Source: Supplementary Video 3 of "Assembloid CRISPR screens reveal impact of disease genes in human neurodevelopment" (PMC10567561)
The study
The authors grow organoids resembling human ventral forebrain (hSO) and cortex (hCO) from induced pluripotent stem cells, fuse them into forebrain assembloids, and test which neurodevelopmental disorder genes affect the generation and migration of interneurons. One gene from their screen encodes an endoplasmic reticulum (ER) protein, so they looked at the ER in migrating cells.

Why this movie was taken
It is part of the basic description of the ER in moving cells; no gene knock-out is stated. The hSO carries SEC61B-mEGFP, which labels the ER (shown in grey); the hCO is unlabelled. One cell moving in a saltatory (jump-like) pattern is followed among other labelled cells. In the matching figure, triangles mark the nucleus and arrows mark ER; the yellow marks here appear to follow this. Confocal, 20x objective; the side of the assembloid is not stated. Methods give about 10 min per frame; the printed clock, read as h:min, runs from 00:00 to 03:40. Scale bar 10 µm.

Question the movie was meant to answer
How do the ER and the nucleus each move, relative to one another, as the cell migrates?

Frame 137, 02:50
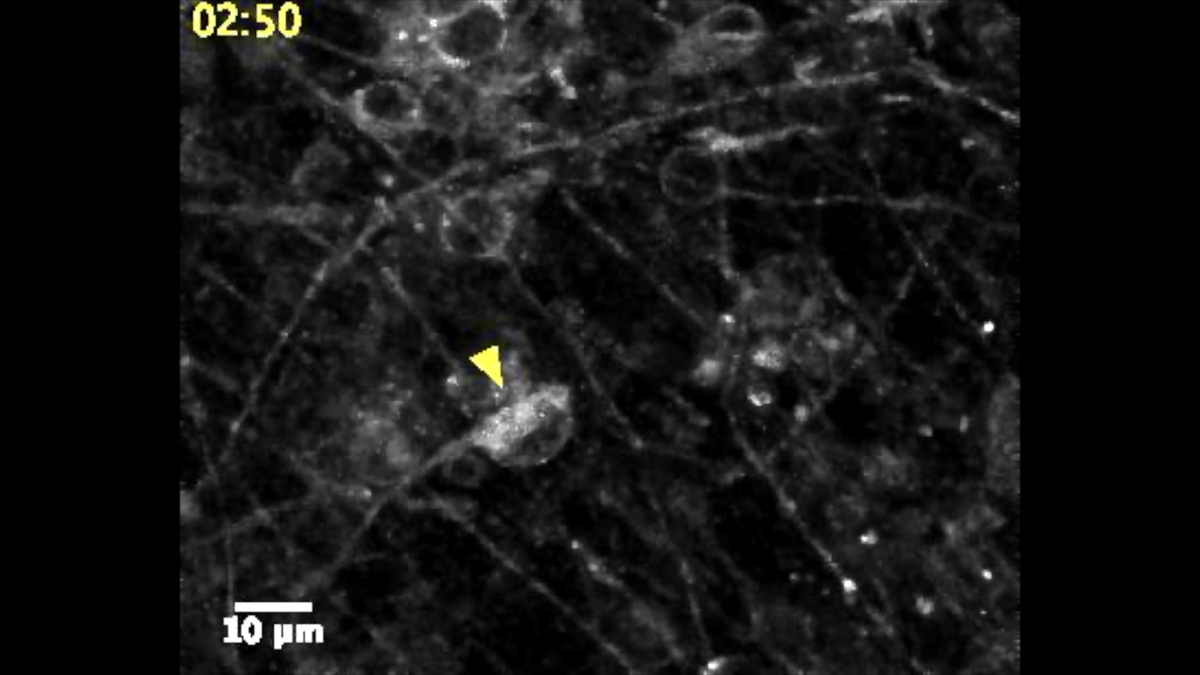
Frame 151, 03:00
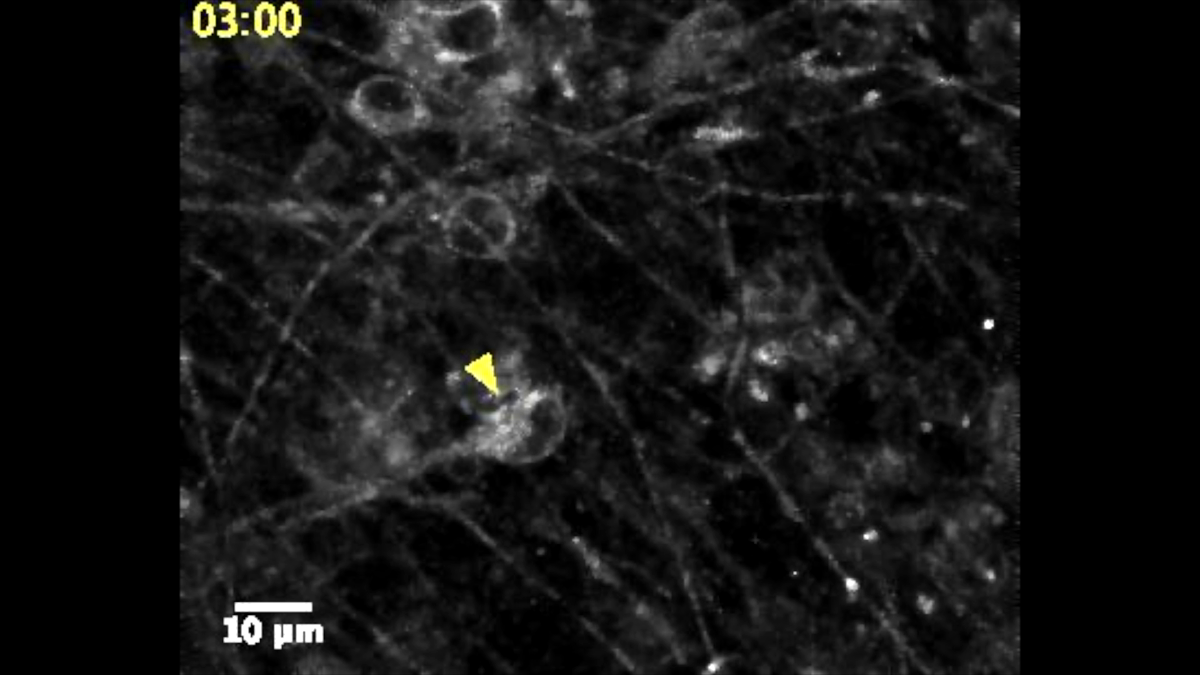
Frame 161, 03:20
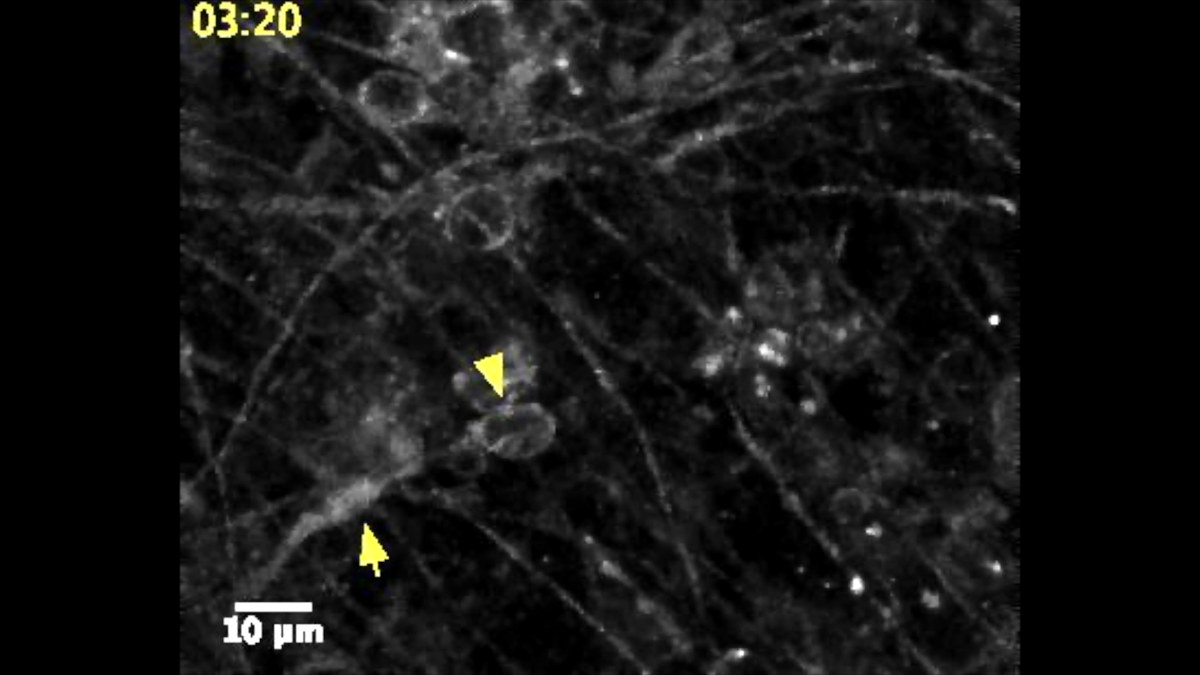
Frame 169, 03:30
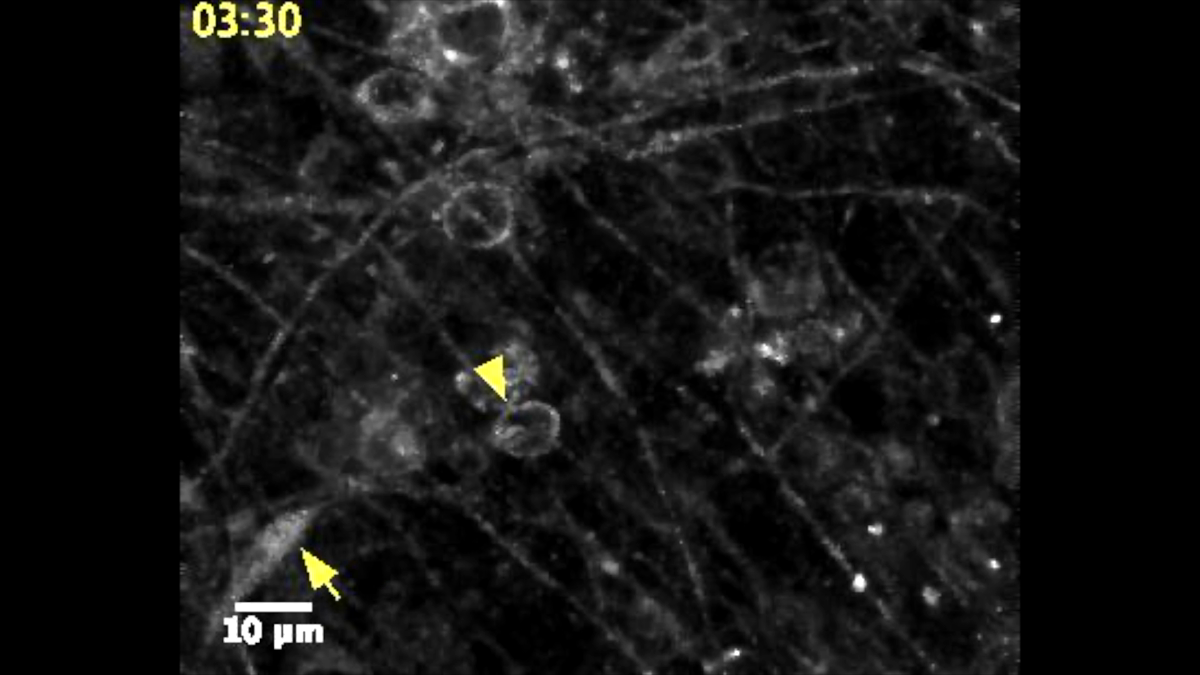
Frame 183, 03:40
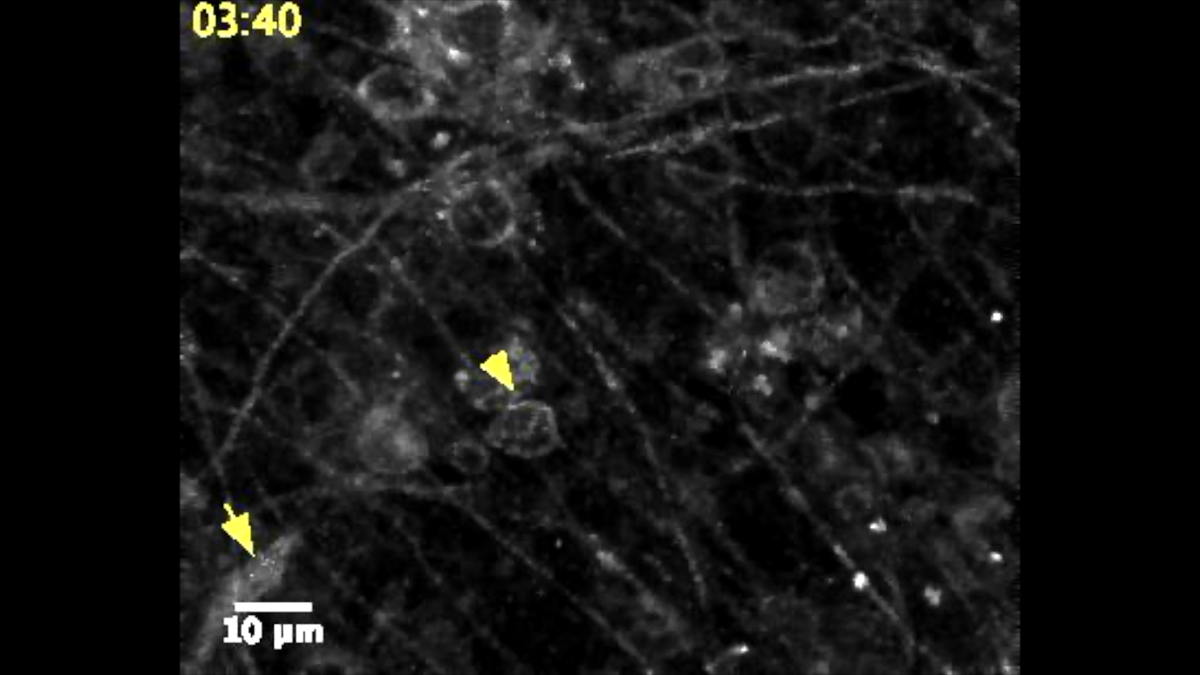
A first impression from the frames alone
The nucleus stays put although ER leads by about 40 µm, so separation alone does not seem to trigger a jump. Seen: both completed jumps followed ER leads of about 28-30 µm. In the third step the lead passes that range, at about 36-38 µm by 03:30 and roughly 40 µm by 03:40, while the nucleus shifts only about 1 µm per interval. Established: in other migrating interneurons, nuclear movement depends on microtubule pulling and actomyosin contraction, with the centrosome moving ahead first. Inference: ER advance may be permissive, while a separate event such as contraction, linker engagement or centrosome arrival fires the jump. ER export could then run on without nuclear coupling. The movie ends before the outcome, and the late link between bulge and nucleus is unseen.

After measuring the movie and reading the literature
Nucleus waits while ER leads by 40 µm
Near the end of this movie the cell's ER bulge is about 41 µm ahead of a still nucleus, but this rests on one 10-minute interval beyond 36 µm in one cell, and the paper's graphs show another normal cell waiting at similar leads before its nucleus jumped, so the wait is probably ordinary and the clip just ends.

What cannot be tested comes first: the movie ends before the third step is resolved, and it carries no cell fill, centrosome or myosin label. One test that could be run went against the first reader. In the six cells plotted in the paper, nuclear jumps become more frequent as the ER lead grows: 3 of 51 intervals below 20 µm, 6 of 17 at 20-28, 5 of 8 at 28-36, and 4 of 6 at 36 µm or more (values read by eye).

A migrating interneuron moves in two beats. Cytoplasm and organelles advance into the leading process, then the nucleus jumps after them. In the third beat of this movie, the lead grows from about 20 µm at 03:10 to 24, 37 and 41 µm, while the nucleus moves less than 1 µm per interval. Two earlier jumps came from 29-33 µm. This is seen. It is one cell, and only one 10-minute interval starts above 36 µm, since the frames are repeats. The bulge is probably the same cell's, because it follows an ER strand that was continuous at 03:10, but the link is not visible at the end.

Is such a lead abnormal? Extended Data Fig. 7 gives nine peak leads in five other cells, 23-49 µm; 4 of 9 reach 36 µm and 2 of 9 exceed 41 µm. Of six intervals that start at 36 µm or more, the nucleus stayed nearly still in two. Both are in hSO cell #2, which then jumped about 37 µm. So a quiet interval at this lead has a precedent, though in one cell only. Against this reading, two other cells moved their nuclei 11 and 18 µm directly after peaking at 38 and 44 µm, and no other cell with two plotted steps raised its second peak by more than 1.5 µm, whereas this one rises by 8-12 µm.

The movie's cell matches hSO cell #1 (r = 0.99 for both curves), whose plot stops at 150 min; the third step is therefore left out of the graph, not contradicted by it.

What stands: no single distance fires the jump at once. What does not stand: that this stall shows lead to be unimportant. Lead predicts jumping in the plotted cells, although time since the last jump rises with it, so cause is untested. Cells also move without visible ER displacement. Uncoupled centrosome advance is known in BICD2 mutants and longer swellings under JNK inhibition.

Verdict: real, but a censored step within the range the source paper plots. Later frames of the same recording would settle it.

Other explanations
1. True loss of coupling, ER export running on without the nucleus (about 8%). For: no visible link at 210-220 min; lead above this cell's own earlier values. Against: link also thin at 120 min just before a jump; only one interval past 36 µm.
2. Late bulge belongs to another cell or process (about 8%). For: gap at 210-220 min, field edge, no cell fill. Against: it moves along the strand that was continuous at 190 min, and the authors mark it as this cell. Not excluded.
3. Drift, fading, repeated frames or display (about 2%). Repeats are real but only limit sampling to 10 min; field shifts are far below 10 µm; the bulge dims (mean grey about 90-100 against about 200 in step 1) but stays visible.
4. Something else, such as a real pause in migration (about 2%); cannot be tested before the end of the clip.
Jump probability rising with lead is not a rival: it was tested and seen in the plotted cells, and fits explanation 1 above all as a chance event that had not yet happened.

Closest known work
Nearest: PMC10567561 (source, opened), Extended Data Fig. 7: same measure, very probably the same cell; leads of 44 and 49 µm before jumps and one cell waiting at 38-49 µm. Left as new: only that this cell's unplotted third step reached about 41 µm, with unknown outcome.
PMC7642122 (opened): mouse interneurons, swelling distance and duration; control swellings last about 11 min and JNK inhibition lengthens this to about 18 min; not ER.
PMC7362644 (opened): BICD2 K775X gives larger nucleus-centrosome distance with impaired nuclear movement; centrosome, mutant, mouse cortical neurons.
PMC4522564 (opened): nucleus-centrosome distance varies with substrate in mouse MGE cells; no ER.
PMC4289176 (opened, abstract passage only): myosin II and F-actin needed for Golgi positioning before nucleokinesis.

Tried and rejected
Drift by registration: too small. Authors' yellow marks as tracker: hand-placed, used only for rough leads in Video 4. Matching the movie to hCO #1: r = -0.06. My first report called the jump-probability test impossible; it was run on the eye-read plotted points and showed a rise with lead. My first report also pooled 11 peaks including this cell's own two; now nine from other cells. It implied several cells waited above 40 µm; only hSO #2 did. Searches found no ER-specific lead threshold elsewhere. Not possible here: cell fill, centrosome or myosin marker, frames after 03:40.

